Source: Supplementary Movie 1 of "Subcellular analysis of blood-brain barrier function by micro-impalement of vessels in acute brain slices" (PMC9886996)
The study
The authors insert fine glass pipettes into vessels of acute brain slices (300 µm thick, mainly from young C57BL/6 mice) to control the solution inside the vessels, and combine this with microscopy to study the blood-brain barrier.

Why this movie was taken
It illustrates the basic technique. A bevelled glass pipette (tip about 3 µm) holding a tracer solution is guided by micromanipulator to the wall of a venule to pierce it; pressure (about 100 mmHg in the paper) is used to eject the solution. Single greyscale transmitted-light view (the paper names DIC or Dodt contrast; DIC for the matching figure), with no fluorescence shown. The slice is probably mouse; the movie's legend does not state species or region. Printed labels mark the venule, the injection pipette and two places called "Filled capillary"; they are present from the first frame, so they do not show the state at that moment. Printed scale bar 20 µm. 20 frames; frame interval not stated.

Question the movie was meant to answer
What happens to the vessels and their contents when a pipette is used to pierce a venule and eject solution?

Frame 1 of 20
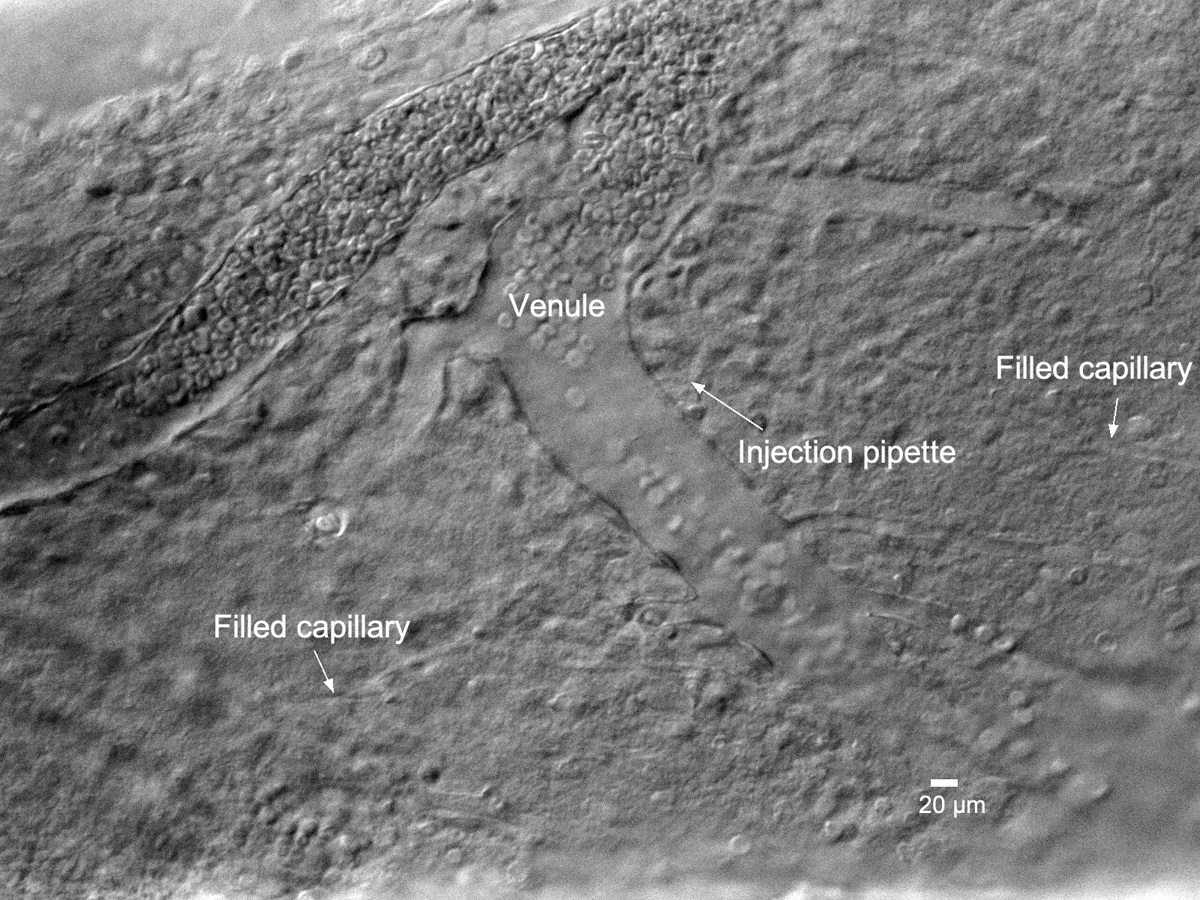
This is a severed piece of brain circulation: a venule, its side branches and a larger vessel it joins, embedded in neural tissue. In life, venules collect blood from capillaries under low pressure. Their thin wall is an endothelium sealed by tight junctions, backed by basement membrane, pericytes and astrocyte endfeet; together these make the blood-brain barrier. In a slice the heart no longer drives flow, so blood stays where it was trapped, and many vessels have cut ends. The experiment restores control of the lumen: a pipette through the wall should replace the blood with chosen solution, provided the wall reseals around the glass and the branches remain open.

At this moment the larger vessel is packed with red cells, many recognisable as discs, which suggests they are stagnant but intact. The packing continues into the junction and thins to a loose group in the upper venule; farther along, the venule holds only scattered cells in clear fluid, between walls held well apart. It may have partly drained during slicing, or some solution may already have entered; one frame cannot say. Narrow branches leave the venule on both sides, offering routes toward capillaries. I cannot clearly make out the pipette tip at the wall, so piercing is not yet shown, and the "Filled capillary" labels are not evidence of filling.

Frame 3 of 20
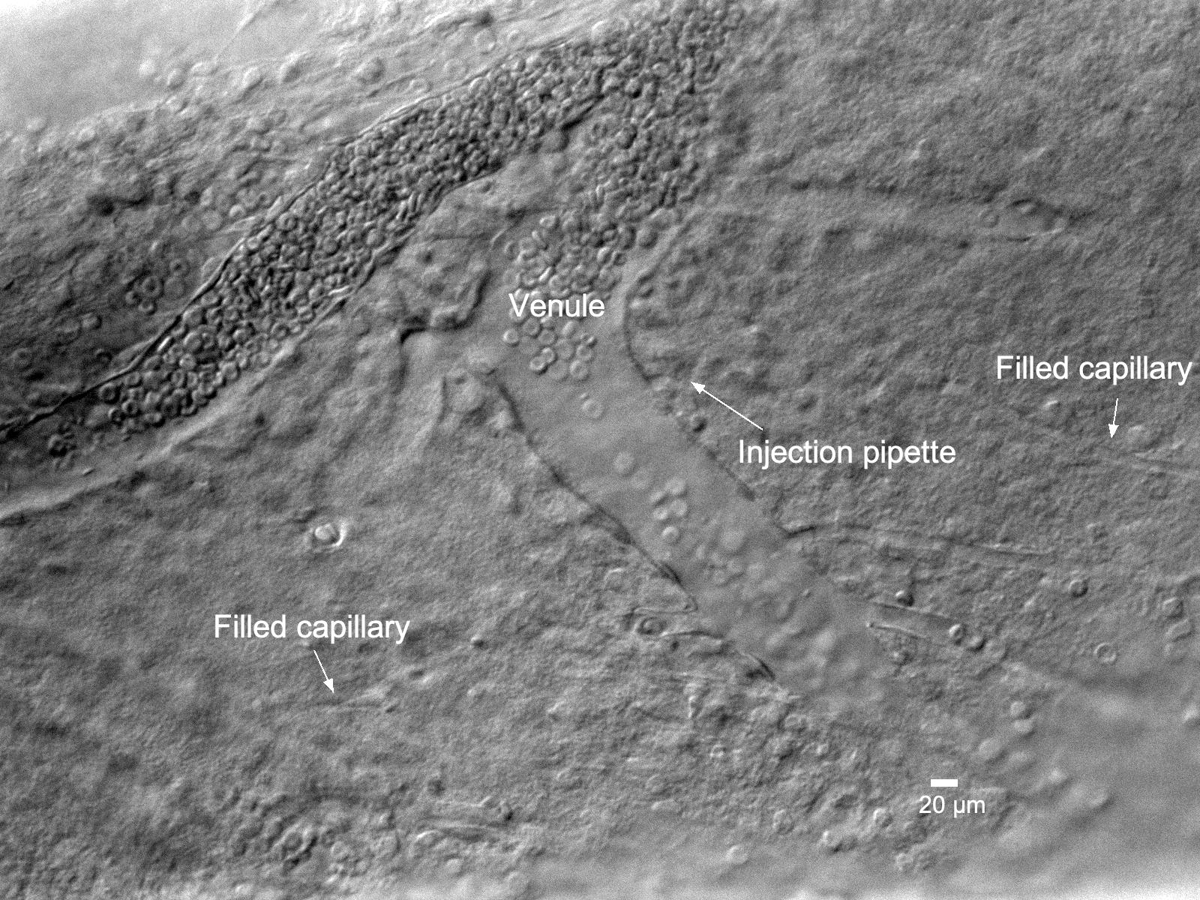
The venule has not yet been visibly flushed: its red cells keep roughly the same arrangement, with a loose cluster below the junction and a small group farther along the lumen. Their slight displacement, with no sustained sweep into the branches, gives no clear sign of pressure-driven flow. The focal plane has shifted, bringing different cells and stretches of wall into view, so the sharper capillary near one label is not evidence of filling.

Many of the venule's cells are smooth discs with a clear central dimple, and some lie edge-on. They are neither obviously spiked nor swollen, which suggests that the fluid around them is near-isotonic. The separate cells below the pack seem free to move rather than bound in a clot, so they should respond when ejected solution creates flow. The walls remain apart, with no visible indentation or puncture.

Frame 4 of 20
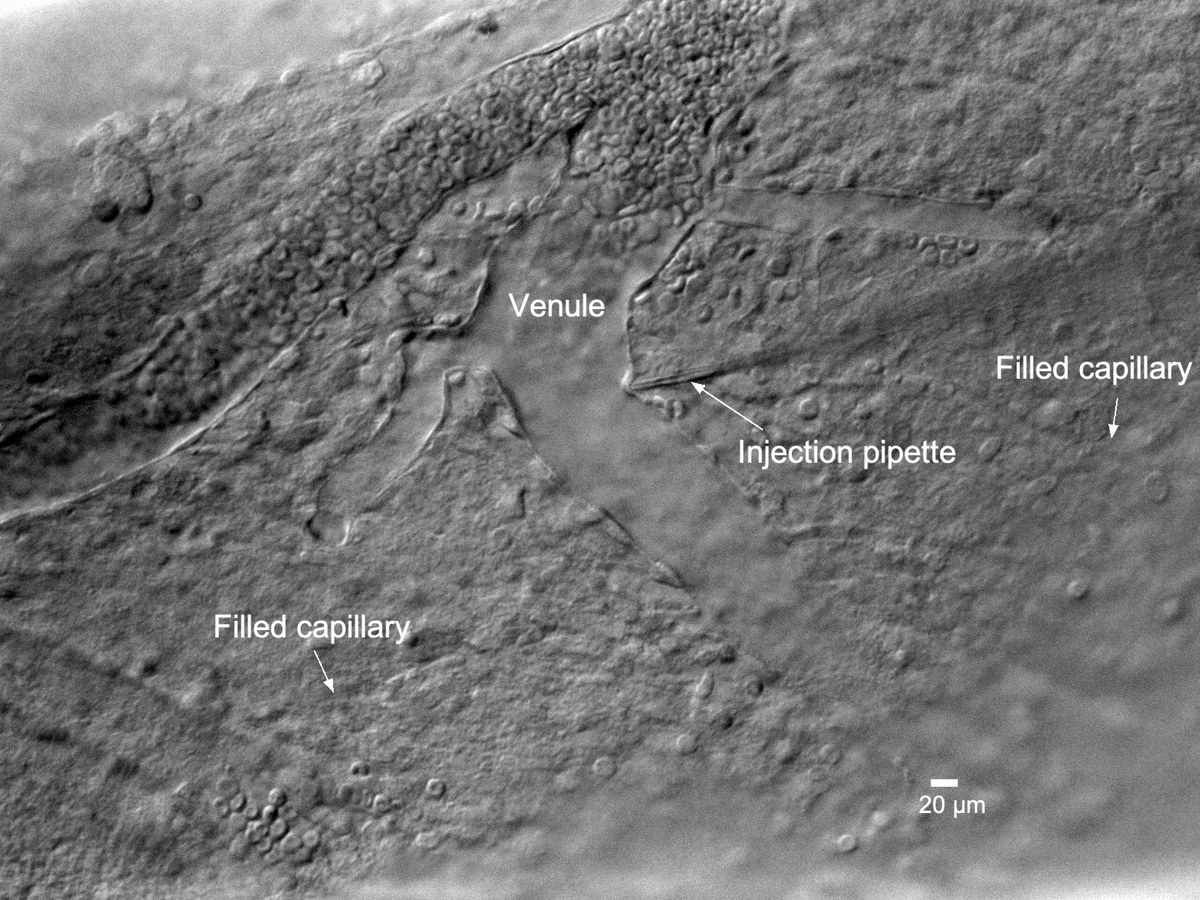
The venule wall now meets the injection pipette, whose tapered tip ends at a sharp corner in the endothelial outline beside a branch opening. The wall probably bends because its thin endothelium and basement membrane yield before they tear, but the natural angle of the wall could add to the corner. The tip does not clearly extend into the lumen, so I read this as contact or early indentation, with piercing unproven.

The lumen at this level holds almost no sharp red cells, and the pack now ends nearer the junction. That could mean ejected solution has pushed cells away, but the focus has moved to another depth. Red cells are denser than saline and settle in still fluid, so they may simply lie out of focus; faint mottling farther down the lumen fits this. The larger vessel remains packed, and cells remain in an upper side branch. Clearly outlined branch mouths show possible outflow routes, but not that they are carrying flow.

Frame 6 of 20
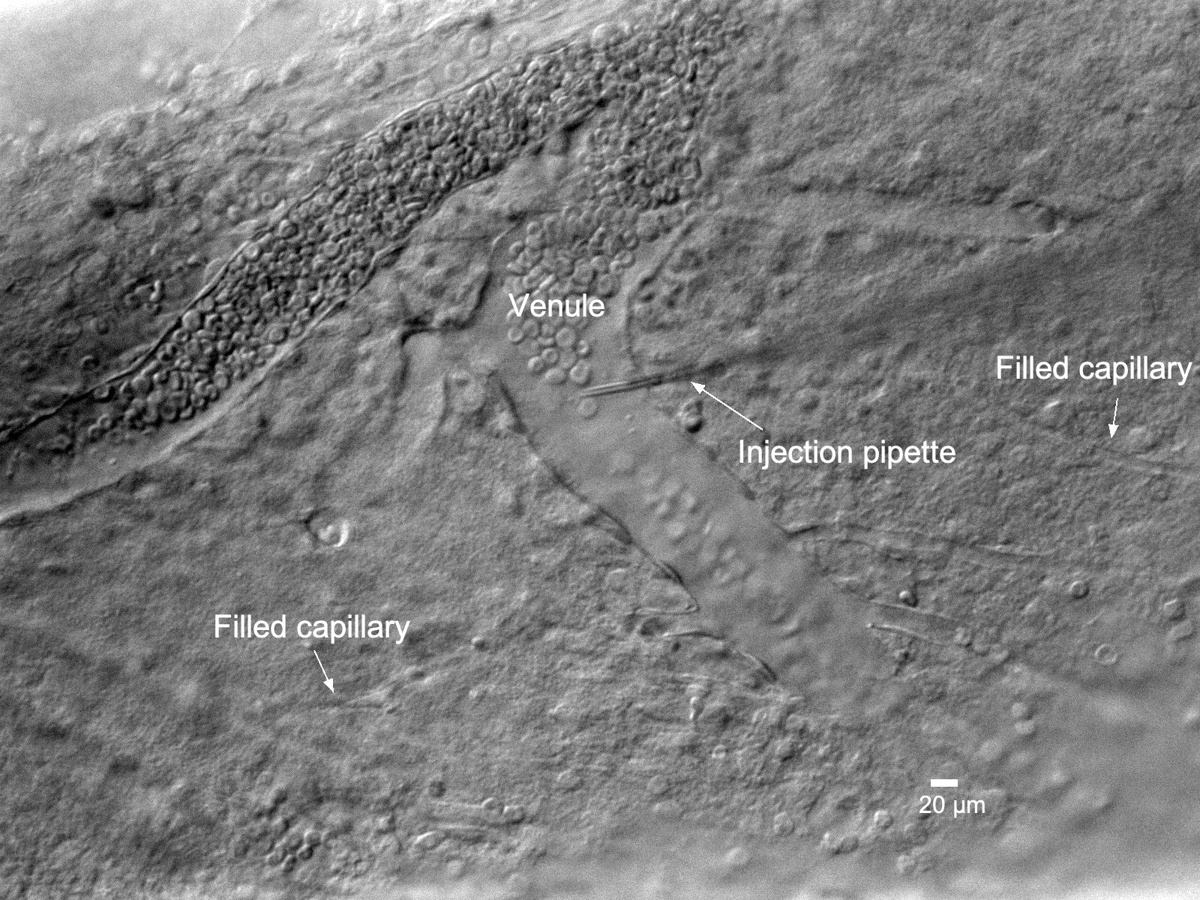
The pipette has most likely breached the venule wall. The wall first bulged slightly farther inward at the contact point. Now the tapered tip extends about two red-cell widths beyond that point, and it is sharp in the same plane as the red cells beside it, which places it inside the lumen. The sharp corner in the wall is gone. Probably the stretched endothelium and basement membrane gave way and recoiled around the glass, although the focus also shifted and no frame catches the rupture. How well the wall seals cannot be judged here.

Strong ejection has not visibly begun: smooth, dimpled red cells still lie loosely grouped between the tip and the junction, which in life is probably the downstream side, with one right beside the tip, where a jet should scatter them. Their reappearance at this depth favours my earlier reading that they were out of focus in frame 4 rather than flushed away. The larger vessel stays packed, and the capillary outlines now visible near the labels probably reflect focus, not filling.

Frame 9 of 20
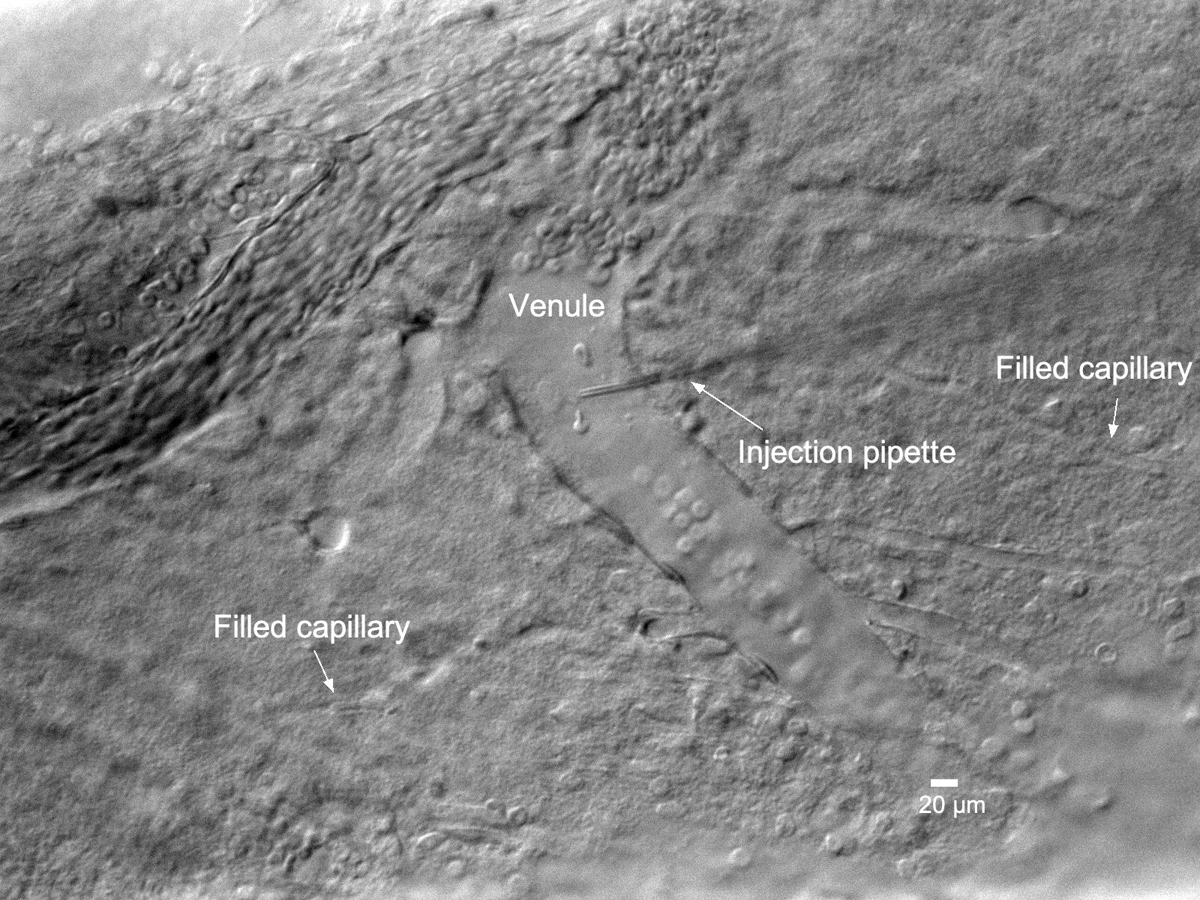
The pipette is now driving fluid through the venule, which supports the reading that its tip lies in the lumen. After holding their positions through frame 8, the red cells between tip and junction have been cleared within one frame step. The tip and nearby walls stay in much the same focus, so flushing explains this better than defocus.

The larger vessel's formerly stagnant pack is smeared along the vessel axis, as cells moving during exposure would be, and now spreads into the clear strip beside it. The pack was therefore mobile, not a fixed clot. Beside the tip, near where a round disc lay in frame 8, a body shaped like a teardrop with a tail stays behind; it is probably that red cell, caught and drawn out by flow. A second narrow body, on the other side of the tip, could be stretched or simply edge-on.

Far-venule cells move only about one red-cell width away from the tip, so most flow probably takes the lower-resistance route through the junction. Small branches respond too: the stretch of one labelled capillary nearest the venule gains an outline, and a body lodged in the round end of a curved side branch has gone. They change more than the tissue around them, so fluid is probably entering, although focus shifted slightly.

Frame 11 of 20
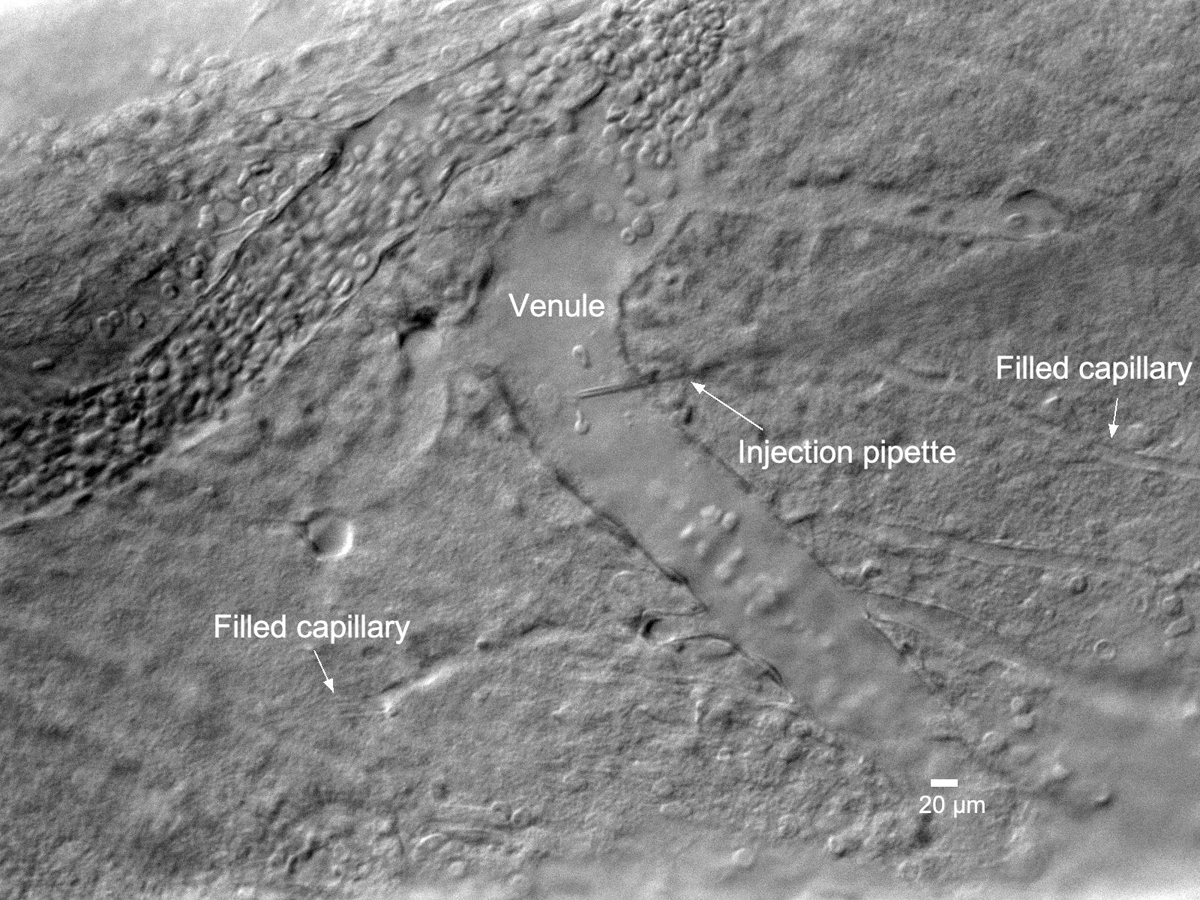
The injected solution has now passed from the venule into the larger vessel and is diluting its blood. The cell cluster at the junction breaks up first, leaving a few stragglers; then the pack beside it loosens into separate discs with clear fluid between them, while both ends of the larger vessel remain crowded. The discs are no longer streaked, so flow there has probably slowed, though a focus change could also sharpen them. They remain round and dimpled, which argues against strong osmotic swelling or shrinkage.

The two narrow profiles by the tip keep their places and shapes while free cells are swept away. They are probably tethered, perhaps red cells stuck to endothelium or glass; red cells adhered to glass do draw out membrane tethers in shear flow (PMC8228733).

Far-venule cells have moved a little more than another cell width away from the tip, in shrinking steps, as if that end fills against rising resistance. The capillary nearer the far venule opens outward in sequence: the firm outline that began near the venule reaches the middle stretch, then a fork just short of the label, while the labelled stretch is still faint. That order fits filling better than refocusing. The other labelled capillary also gains a continuous outline, but nearby tissue changes focus as much, so it remains uncertain.

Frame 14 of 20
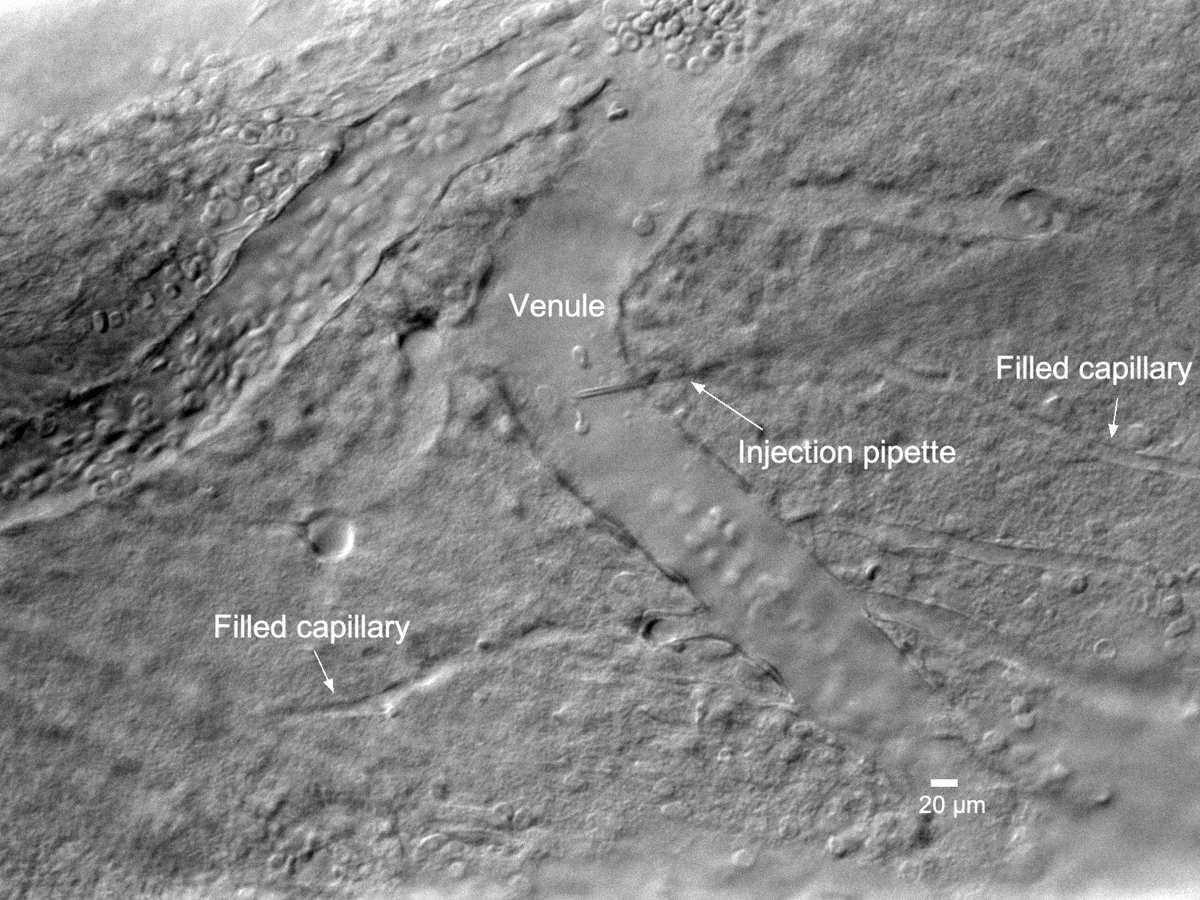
The injected solution goes on washing blood out of the larger vessel, now in a renewed surge. Its red cells blur into long streaks along the axis, then shorter ones, then become separate discs again, so flow accelerated and slowed. With the earlier lull, this suggests pulsed pressure or changing downstream resistance. The surge leaves the lumen much emptier and the junction almost clear, while a compact cluster beyond the junction recedes but holds together. Discs in the tissue just outside the wall barely move, so the wall still separates flow from its surroundings.

Solution is also entering narrow branches. In one that opens from the larger vessel, a short file of red cells retreats from the mouth by about one cell width, and clear fluid follows behind it. In the capillary nearer the far venule, the firm outline crosses the fork and reaches the label at frame 12, then stays. The tissue around it looks unchanged across that step, so pressure opening and filling this segment is now much likelier than refocusing, though no tracer is visible. The other labelled capillary no longer changes.

Far-venule cells make one last small move and almost stop, so little steady flow leaves that way. The two profiles at the tip stay put, supporting tethering.

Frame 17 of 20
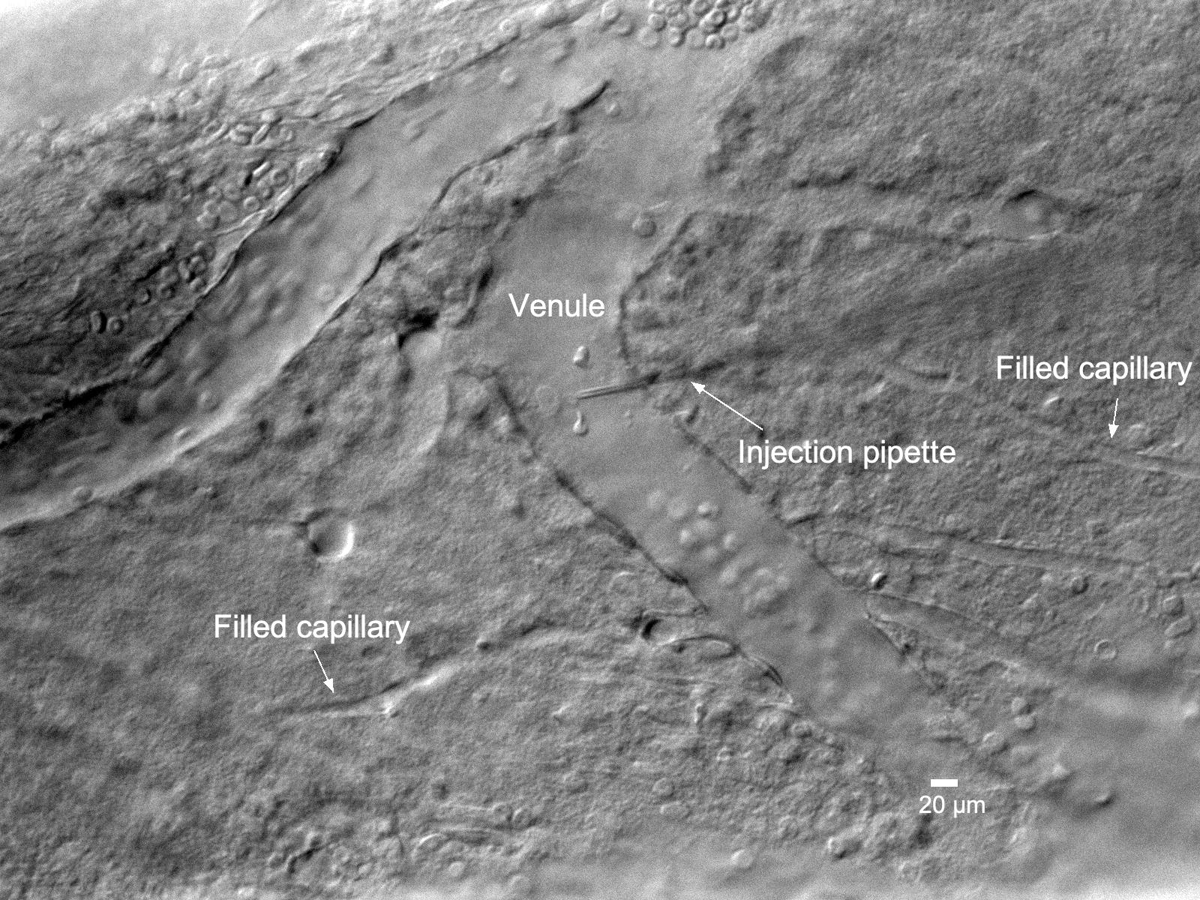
The injected solution has now nearly washed the larger vessel clear, in another surge. Its separate discs blur into long axial streaks, then shorten, leaving a few cells in clear fluid, with crowding and blur persisting toward the end away from the junction. The part nearer the junction clears first, as expected if fresh fluid enters there and pushes blood ahead of it. Late in the surge, a few discs beside the wall stay sharp and seem to creep away from the junction while cells farther inside still blur, consistent with viscous drag slowing flow at the endothelium. The compact cluster at the opposite end recedes only slightly, so displacement that way is slow.

The walls show no obvious widening, and discs in the tissue outside stay put, so I see no gross leak. The file of red cells in the larger vessel's narrow branch hardly advances, and far-venule cells shift and turn only modestly: the small outlets pass little flow even during a surge in the main route. The tailed profile at the tip keeps its place and shape throughout, while the other turns without leaving, strengthening the case for tethering. Both labelled capillaries look unchanged, so any filling has not visibly progressed.

